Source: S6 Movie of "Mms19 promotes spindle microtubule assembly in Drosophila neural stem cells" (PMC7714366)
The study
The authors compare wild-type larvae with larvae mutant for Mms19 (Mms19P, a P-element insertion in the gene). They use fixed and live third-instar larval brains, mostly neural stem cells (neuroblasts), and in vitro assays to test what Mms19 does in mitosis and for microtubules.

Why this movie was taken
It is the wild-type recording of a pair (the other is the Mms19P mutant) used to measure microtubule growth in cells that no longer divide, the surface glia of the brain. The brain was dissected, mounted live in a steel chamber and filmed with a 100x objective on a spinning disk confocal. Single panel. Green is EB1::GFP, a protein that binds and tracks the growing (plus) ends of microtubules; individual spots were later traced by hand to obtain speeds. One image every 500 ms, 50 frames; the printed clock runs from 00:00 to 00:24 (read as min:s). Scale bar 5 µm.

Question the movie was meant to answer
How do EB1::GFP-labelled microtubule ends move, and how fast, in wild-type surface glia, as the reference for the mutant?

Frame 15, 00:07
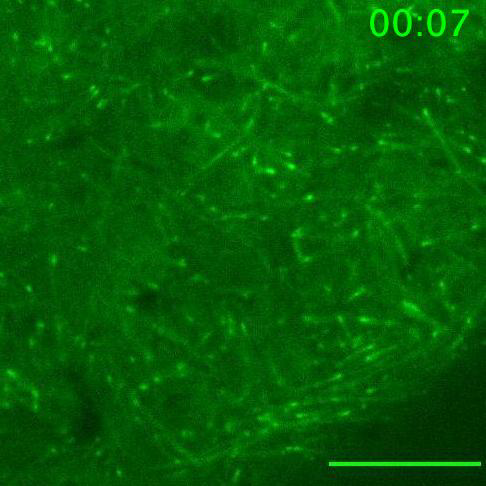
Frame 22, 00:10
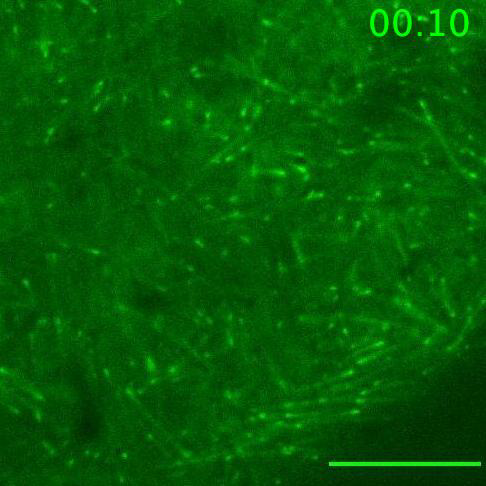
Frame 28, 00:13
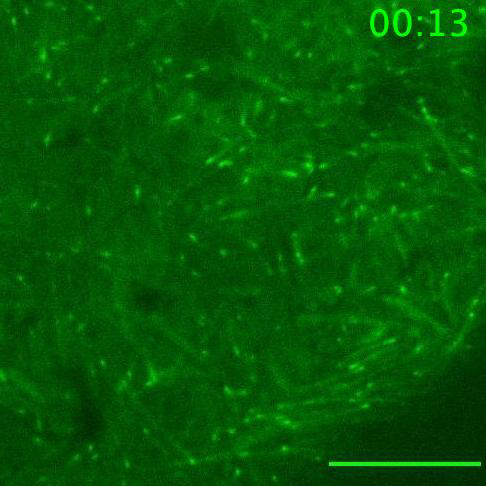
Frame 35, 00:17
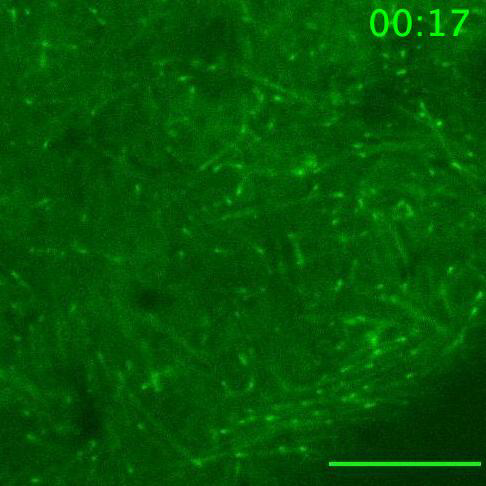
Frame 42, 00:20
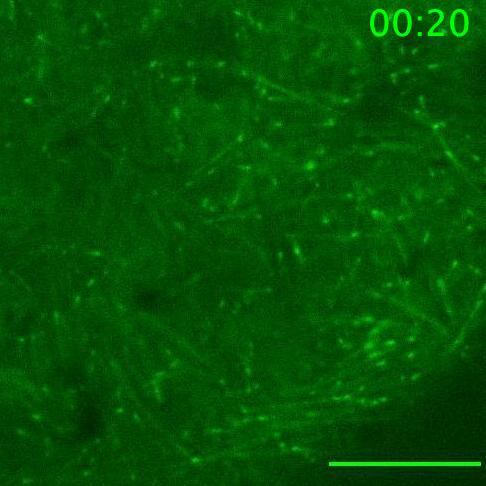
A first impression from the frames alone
Filaments converge on one point at the glial margin and ends grow away from it, suggesting a non-centrosomal anchoring or nucleation site. The notes treat the wedge as one structure that loses EB1. Across the frames it thins into an oblique filament. This filament, a steeper neighbour and the filament along the margin all point to roughly the same vertex and form a fan that stays to the end. Comets on the steep and marginal arms move away from the vertex. The one on the steep arm covers about half a micrometre between about frames 28 and 43, close to the movie's typical speed. Plus ends leaving a shared point would mean minus ends are gathered there. Differentiated cells are known to use cortical or junctional minus-end sites (for example Patronin/CAMSAP, Shot or gamma-tubulin). A site at the glial edge would help explain the margin's ordered array beside a disordered interior. The vertex itself and any minus ends are inferred, because EB1 does not mark them.

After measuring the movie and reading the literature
Glial-edge filament fan; common origin untested
Near the edge of one fly larval brain, three microtubule filaments point at one spot and most growing ends on them move away from it, but one end grows toward it and none was seen to start exactly there, so a shared anchoring site is possible but not shown.

What would settle this cannot be done here: no minus-end marker, no depth, no regrowth. The comet tests I could run did not single out the vertex, and they are only moderately sensitive: a planted source of six outward comets was found in 36 of 60 trials. I therefore leave the proposed anchoring site undecided.

The fan itself is real. The movie is steady. Three filaments at the edge of the glial sheet point to one place within tens of nanometres by the printed bar. It is the strongest convergence in the field, and none of 60 randomly rotated fields equalled it, although that null ignores edge geometry. It is present from the first frame. The meeting point is extrapolated: two filaments stop short of it and the marginal one continues past.

The reader was mostly right about direction on the arms. Of ten tracks on them, nine move outward and one inward, counting short fragments. The named steep-arm comet covers half a micrometre in frames 28-43 at typical speed. The exception matters: on that same arm a bright end grows toward the vertex in frames 15-27 and fades at the arm's inner tip. The steep arm thus has at least one plus end facing the supposed minus-end site.

Counting every comet within about two micrometres gives seven out and three in, or five and three with a stricter angle; 15-31% of tissue points do as well, and 26-58% by a stricter line test. New tracks start near the point no more often than elsewhere, one against a mean of 1.83. In the only other glial movie, from the mutant, the strongest edge convergence has one out and four or five in.

The simplest account is a few locally polarised filaments lining up at the edge, perhaps at different depths (untested). An anchoring site remains possible, about one in six.

The source paper uses this field only for speed; Fig 4D shows it without comment. The nearest work, on the same glia, places a minus-end marker around the nucleus rather than the cortex, which weighs against an edge site; oocytes and follicle cells do have cortical Patronin sources. Speeds by the printed bar and clock are about a quarter of those in Fig 4F, so distances are nominal. The claim covers one fan in one brain.

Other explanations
1) Local minus-end anchor or nucleation site at the glial edge (about 20%). For: convergence; 9 of 10 arm tracks outward. Against: inward comet on the steep arm; 1 track start within 1 um; gaps before the vertex; no bright focus. PMC8390003 reports NodGFP (its minus-end marker) around the nucleus and not at the cortex in wild-type subperineurial glia.
2) Ordinary centrosome or perinuclear MTOC of a surface glial cell near the edge (about 12%). For: a check describes microtubules extending from an MTOC to the periphery. Against: no bright EB1 spot or burst of comets at the point. The movie cannot separate it from rival 1 by markers.
3) Overlap at different depths or a folded edge: one form of the best reading. For: single plane, three arms. Untested: no z-stack.
4) Imaging artefact (<3%). Against: no drift, repeats or splice. Mean intensity falls from 92 to 80, which cannot create directions.
Remainder: unspecified.

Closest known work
Nearest: PMC8390003 (opened). Same: Drosophila subperineurial glia, EB1GFP; TauGFP fibres run from an MTOC to the periphery, EB1GFP enriched at the cortex, NodGFP around the nucleus, not the cortex. Differs: the passages read give marker distributions, no comet directions and no edge fan. Left as new: one described fan at the edge with mostly outward ends, and no mechanism.
PMC4943857 (opened): Patronin/Shot cortical foci are sources of growing microtubules in the oocyte; in follicle cells most grow from the region of apical Patronin foci. Same mechanism as proposed; differs in cell type, markers and regrowth proof.
PMC6162459 (opened by keyword): review including junctional sites in pupal wing; passages returned do not describe surface glia.
Searches gave no title or opening on a glial-edge organising site; other hits were not opened.

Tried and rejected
(a) Drift, repeats, bleaching: rejected. (b) Random-point and sign-flip polarity tests: no unusual outward excess. (c) Moving the vertex to (448,333) or (440,329): 6/4 and 5/3, no rescue. (d) Track starts and ends within 1 um: 1 and 1, field means 1.83 and 1.82. (e) Looser angles and radii: outward ratio rises (7/3) but 13-30% of tissue points match it. My first angle limit unfairly left out the steep outward comet; corrected. (f) Sensitivity: 36/60 planted sources found. Strong one-way places exist, 8/0 at (268,140), but may be parallel streams. (g) Marginal comets entering from below: none in the kymograph; first seen further up the arm. (h) Repeat in S7: no. (i) Comet width and noise to settle the scale bar: inconclusive.

